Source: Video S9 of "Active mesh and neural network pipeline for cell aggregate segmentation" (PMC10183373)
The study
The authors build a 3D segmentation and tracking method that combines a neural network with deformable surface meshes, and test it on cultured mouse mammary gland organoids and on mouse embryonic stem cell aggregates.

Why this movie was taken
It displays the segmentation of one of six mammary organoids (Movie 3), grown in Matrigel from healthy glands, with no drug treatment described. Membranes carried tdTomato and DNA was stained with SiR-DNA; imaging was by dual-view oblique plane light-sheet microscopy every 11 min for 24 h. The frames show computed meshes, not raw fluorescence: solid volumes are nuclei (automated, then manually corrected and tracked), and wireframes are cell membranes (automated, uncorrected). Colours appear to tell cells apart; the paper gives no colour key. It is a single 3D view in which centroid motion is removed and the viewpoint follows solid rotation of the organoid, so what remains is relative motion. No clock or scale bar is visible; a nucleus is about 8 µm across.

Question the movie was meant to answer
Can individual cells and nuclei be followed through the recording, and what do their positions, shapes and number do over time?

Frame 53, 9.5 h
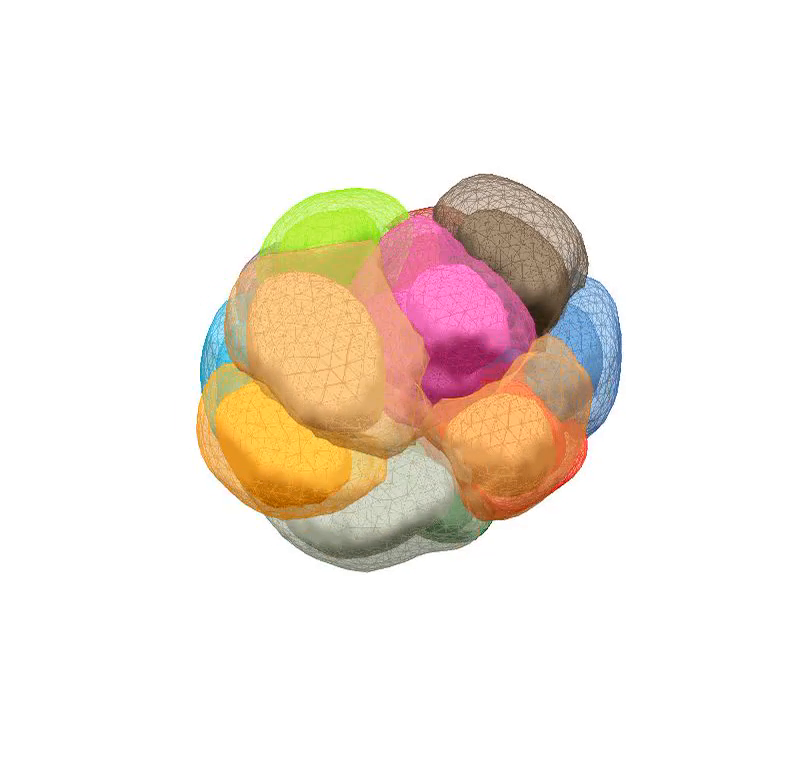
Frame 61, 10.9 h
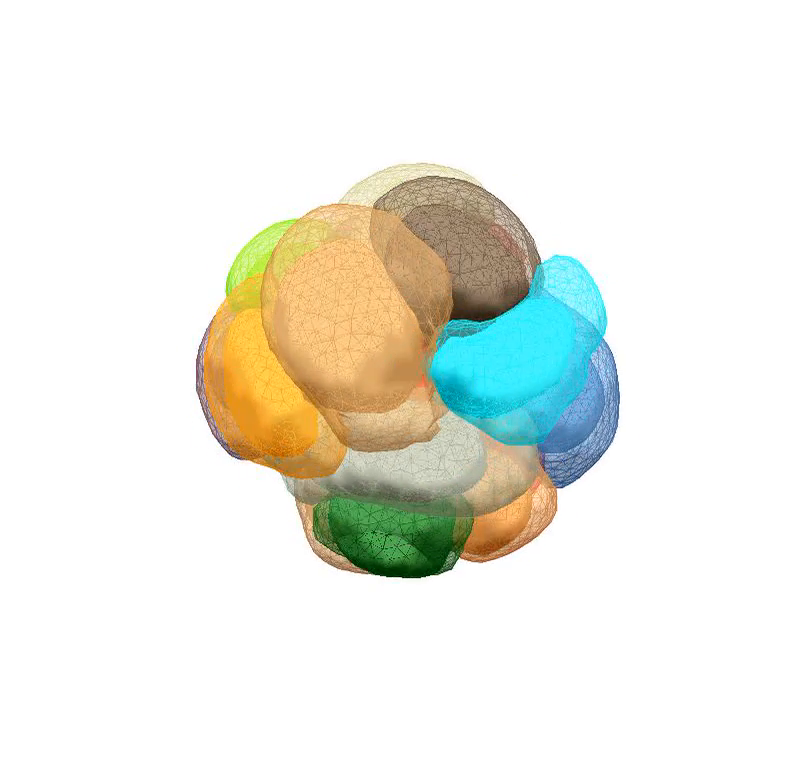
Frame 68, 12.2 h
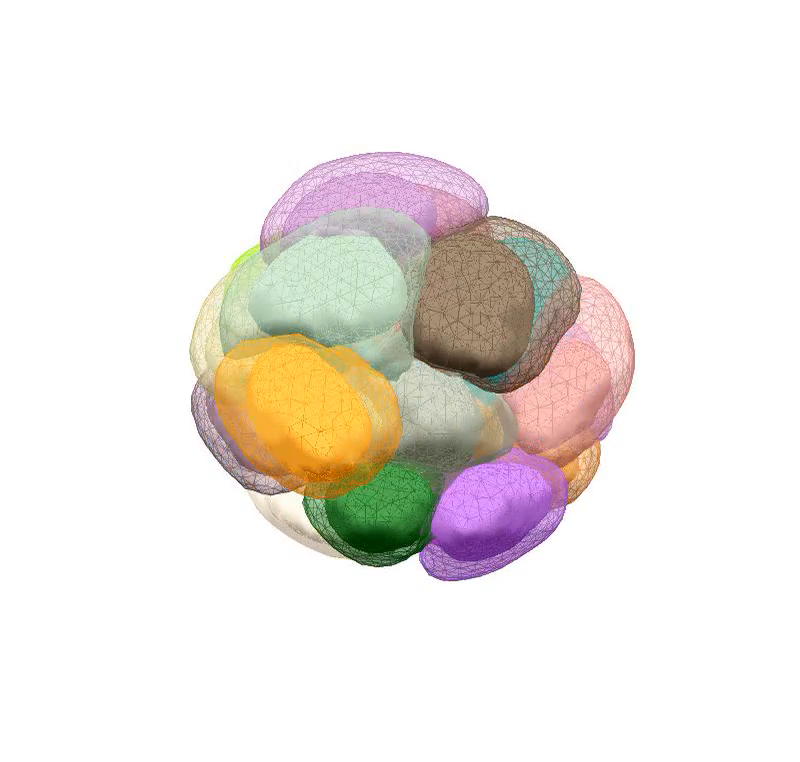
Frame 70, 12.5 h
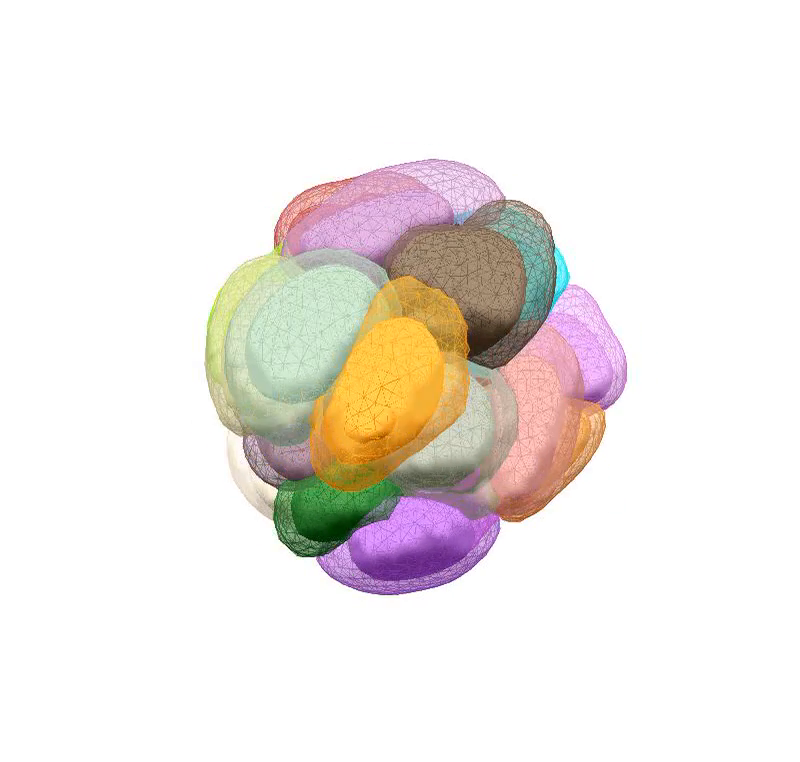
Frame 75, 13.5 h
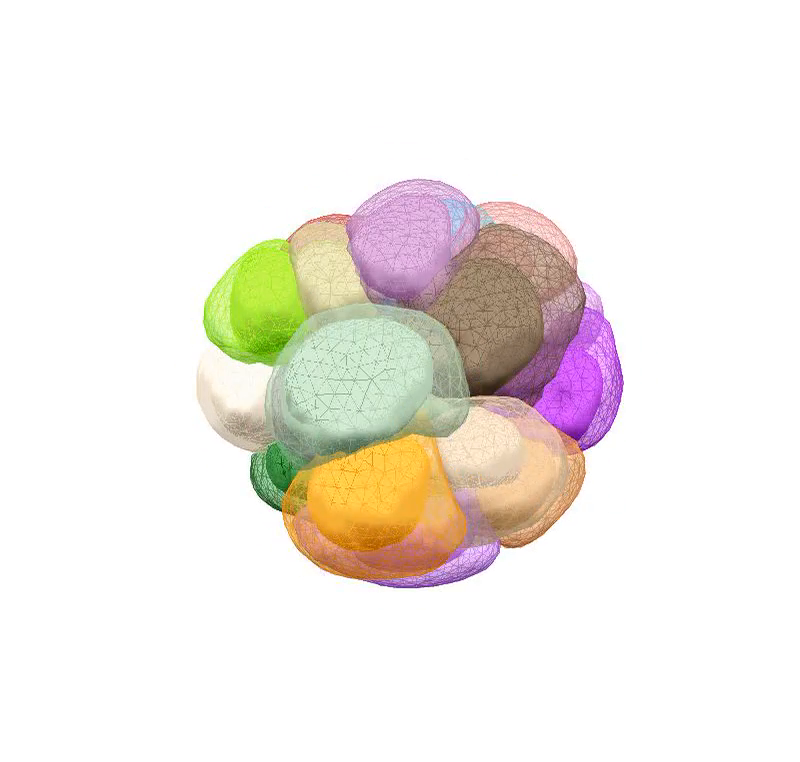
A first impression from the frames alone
The late loss of identities may be a second round of division by cells born in this recording. Frames: following the rendered identity through the sampled frames, the three cells whose labels vanish at 20.5 to 21.3 h appear to be ones newly identified earlier: one lower-pole daughter (about 8.5 h), the cell that surfaced at the upper pole (about 10.0 h) and the front daughter (11.6 h). Their label lifetimes would be about 9 to 12 h. The sister of the lower-pole daughter and the upper-flank cell from 8.2 h seem to keep their labels to the end. Inference: these are either unusually short and unequal cell cycles, with a second burst echoing the first, or a cluster of tracking losses. The last-born cell vanishes first, so birth order is not kept. Cells were not followed in every frame here and similar identities could be reused.

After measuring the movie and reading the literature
Late label losses do not show second divisions
Three of three cells labelled at about 8.5 to 11.6 hours lose their colour labels near 21 hours in one mouse mammary organoid, but the published cell count shows no lasting rise at any of the three losses and one of the three is clearly the same nucleus under a new label, so a second round of division is not supported.

Not tested: raw DNA at 20-21 h and the track files were unavailable, and my area test failed its control on known divisions. What follows rests on meshes and the published cell count of one organoid.

The movie shows a rotating mouse mammary organoid, one colour per tracked cell. The reader saw three cells, first labelled at 8.5-11.6 h, lose their colours near 21 h, and asked whether they divide again after short cycles.

The label history holds for 3 of 3. Gold spans frames 48-115, mint 65-114, khaki about 58-117, in two renderings (by eye). Label lives are 9 to 12 h. Other labels are lost nearby too: taupe at frame 112 and cyan soon after 115.

A second round of division is not supported. Each division must add a nucleus. Fig. 7B gives the count for this organoid (Movie 3). It climbs from 13 to 24 at about 8-17 h, rising at the early label changes; one of these, blue to lime and mauve, is a published lineage (Fig. 5C). It then falls to 21 by about 20 h and stays at 21-22 to the end: lasting gain at 0 of 3 losses. Two spikes of one frame each do occur near the losses; I read them as brief segmentation changes, but they are the main evidence the other way. In the renderings three new visible labels accompany three losses.

Continuity differs by cell. Gold's nucleus clearly continues as lemon: 23-26 px from a fitted rotation, about a fifth of a nucleus, with similar area. Khaki to teal is plausible but loose (60-63 px, visible area down 26%). Mint has no clear successor; it may be a missed nucleus, a dead cell or a hidden division. Reference residuals reach 68 px, so the looser matches are weak.

Why tracks break is inferred. The tracker uses bounding-box overlap with manual repair. Motion is high at frames 115-118 but not at 114-115, when mint is lost. Only 100 frames of Movie 3 were reused for training. Turnover is flat at these times in Movies 4 and 6 (2 of 2 with flat counts); Movie 2 has a modest peak with a rising count and real second-generation progeny (Fig. 5B).

OrganoidTracker describes the same class of error: false short cycles from nearest-neighbour linking. Nothing biological remains as new. For this recording, late label lifetimes should not be read as cell-cycle times. Fig. 6 was opened and does not show this event; Fig. 2, an 8 h section by caption, was not opened because calls ran out.

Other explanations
1. True second division of one or more of the three (about 6%). For: labels were 9-12 h old; two one-frame count spikes lie near the losses; small visible areas of orange-red and teal; Movie 2 has second-generation progeny (Fig. 5B). Against: no lasting count gain at 0 of 3 losses; one new visible label per loss; gold has a single same-size successor. It needs a nucleus to be missed at the same moment.
2. Death, extrusion or lasting loss of one of the three, most likely mint (about 8%). For: count falls 24 to 21 at about 19-20 h, and mint has no clear successor. Against: that fall precedes all three losses; no shrinking or fragmenting nucleus was seen in the meshes. Meshes cannot show chromatin condensation, so this is not excluded.
3. Colour reuse, so that the late three are not the early three (about 1%). Against: each colour is traced in two views with short gaps only.

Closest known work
Nearest: PMC7580893, OrganoidTracker (opened in passages). Same: it states that nearest-neighbour linking creates unrealistically short cell cycles, flags a repeat division within 10 h as an identity switch, and flags appearances and disappearances as likely detection errors. Differs: other software; the losses here are label ends, not assigned divisions. Note that gold (12.2 h) and khaki (up to 11.4 h) would pass a 10 h rule; only mint (9 h) would be flagged.
PMC7373425 (opened in passages): light-sheet tracking of primary mouse mammary acini every 10 min, with false merges and splits counted; cycle times were not found in those passages.
PMC6340703 (search abstract only): embryo rotation hampers cell tracking.
PMC10183373 (source, opened): holds the count curve.
What is left as new: nothing biological, only a caution about this one recording.

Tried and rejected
- Area halving as a division test: failed its own control. For the known mothers, colour references missed most of the blue and bright-blue nuclei, and mint at frame 65 (23,142 px) was merged with neighbours and hardly smaller than peach at 64 (26,190 px). Area therefore carries little weight.
- A uniform label shift (mint to gold, gold to lemon at 115): rejected; gold stays gold (29-38 px) better than mint becomes gold (61-66 px).
- Colour detection alone: ambiguous for khaki and mint after their losses; slate and lime were not detected reliably.
- Rotation fit: uses a sphere approximation and occluded centroids, with residuals up to 68 px, so only the gold to lemon match is tight.
- Timing of Fig. 7B steps: read from a small image; about one frame uncertain (133 movie frames, 134 in the text).

